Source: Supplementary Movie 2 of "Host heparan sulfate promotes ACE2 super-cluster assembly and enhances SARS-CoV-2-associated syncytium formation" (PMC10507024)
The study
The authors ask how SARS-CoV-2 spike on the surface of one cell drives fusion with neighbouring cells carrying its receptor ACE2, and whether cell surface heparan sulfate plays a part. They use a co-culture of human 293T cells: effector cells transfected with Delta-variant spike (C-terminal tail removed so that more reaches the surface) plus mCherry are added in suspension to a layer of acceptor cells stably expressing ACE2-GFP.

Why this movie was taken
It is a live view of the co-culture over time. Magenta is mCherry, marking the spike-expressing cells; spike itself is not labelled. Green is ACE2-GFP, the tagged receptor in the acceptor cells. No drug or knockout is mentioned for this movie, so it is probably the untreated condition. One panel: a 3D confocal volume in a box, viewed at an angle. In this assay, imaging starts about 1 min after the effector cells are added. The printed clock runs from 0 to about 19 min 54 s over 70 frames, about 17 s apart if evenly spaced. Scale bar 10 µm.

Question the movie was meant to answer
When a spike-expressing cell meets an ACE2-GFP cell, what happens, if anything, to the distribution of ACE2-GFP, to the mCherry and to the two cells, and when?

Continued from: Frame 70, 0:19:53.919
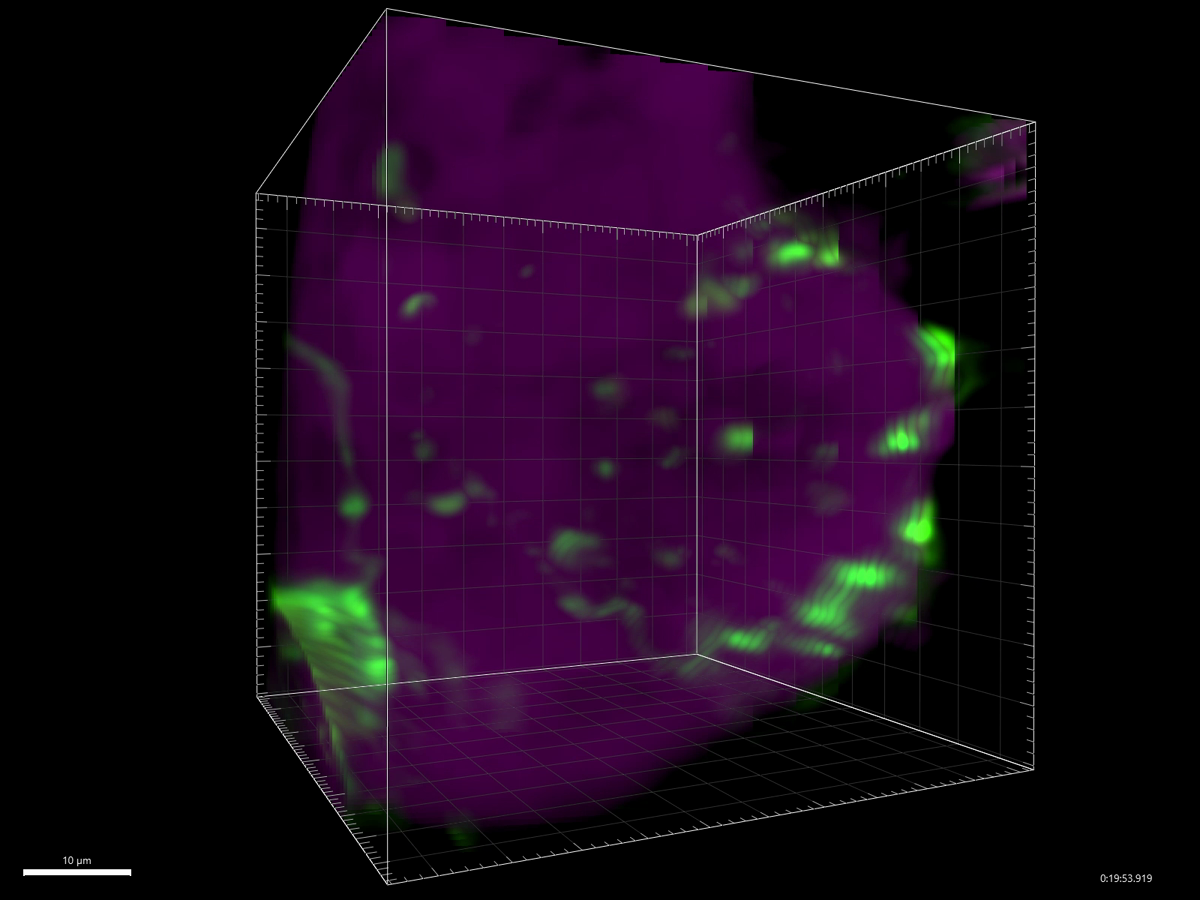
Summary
Spike on the effector cells binds ACE2 on the acceptor, then probably refolds to merge the two membranes. The round effector settled onto the acceptor in the first minute. ACE2-GFP clustered beneath it by 1:09–1:43, merged into a sheet by 2:35 and spread into a broad cup by 5:27, as ACE2-GFP on the acceptor's wider surface dimmed. A third effector, partly outside the volume on the other flank, repeated the clustering from about 2:20. It was the first to share cytoplasm: its mCherry began to fall at about 6:36, mCherry was detectable in the acceptor at 6:54 and levelled off there by about 8:20, while the round effector lost none. Between 11:13 and 11:31 the round effector abruptly lost mCherry as the acceptor brightened again, and a gap in its ACE2-GFP sheet was clear by 11:48. The gap widened into a ring, about 28 µm long at 13:15 and 43 µm by 15:33, as the cells became one syncytium. The rim then broke into patches and rounded bodies. A neighbour behind gained mCherry from about 10:21 and appeared to join.

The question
The movie answers it clearly for the order of events, and partly for mechanism. At each contact ACE2-GFP gathers first (1:43, 3:26). mCherry then crosses, about four and a half minutes after clustering at the third effector (6:54, obvious at 7:45) and about ten minutes after at the round one (11:13–11:31). The round effector's contact opens visibly within the same half minute as its mCherry drops (11:31–11:48). ACE2-GFP moves to the edge of the opening (14:07) and ends as scattered remnants (19:53), with mCherry even across the joined cells. The third effector is cut off by the volume, so its total loss cannot be measured, and a small earlier leak from the round effector, or one from the brighter effector that left view, cannot be excluded. Spike is unlabelled and no condition is compared, so the movie cannot show that spike causes these steps or whether heparan sulfate contributes.

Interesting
First, the contact that clustered ACE2 first was the last of the two to fuse, and the two opened differently. The third effector passed mCherry for minutes with its ACE2-GFP band intact, while the round effector emptied as a gap tore open its sheet. Pore opening and widening may be separate limiting steps, perhaps needing cortical actin; in other co-cultures, fusion follows spike–ACE2 clustering after variable delays and blocking actin polymerization prevents it (PMC8104966). Confidence is moderate, since there is one of each and the third is seen side-on. Giving each effector its own dye and perturbing actin after first transfer would test this.

Second, ACE2-GFP stays in rim fragments for minutes after fusion, though free receptor should diffuse away. It may be cross-linked by spike or trapped in vesiculating double membrane. The persistence is clear, but the cause is uncertain. Labelled spike, photobleaching and correlative electron microscopy could separate these.

Third, a 2–3 µm ACE2-GFP body leaves the third effector's contact at 6:19–6:36, just before mCherry transfer from that same effector, then moves several micrometres into the acceptor. Elsewhere, pores often widen after a spike–ACE2 cluster retracts into the ACE2 cell, and the resulting vesicles lacked the endocytic markers tested (PMC8104966), so this may be fusion-linked retraction rather than ordinary uptake. Confidence is low to moderate, since it happened once and projection hides its depth. Endosome markers, a surface-only dye and endocytosis inhibitors would test it.

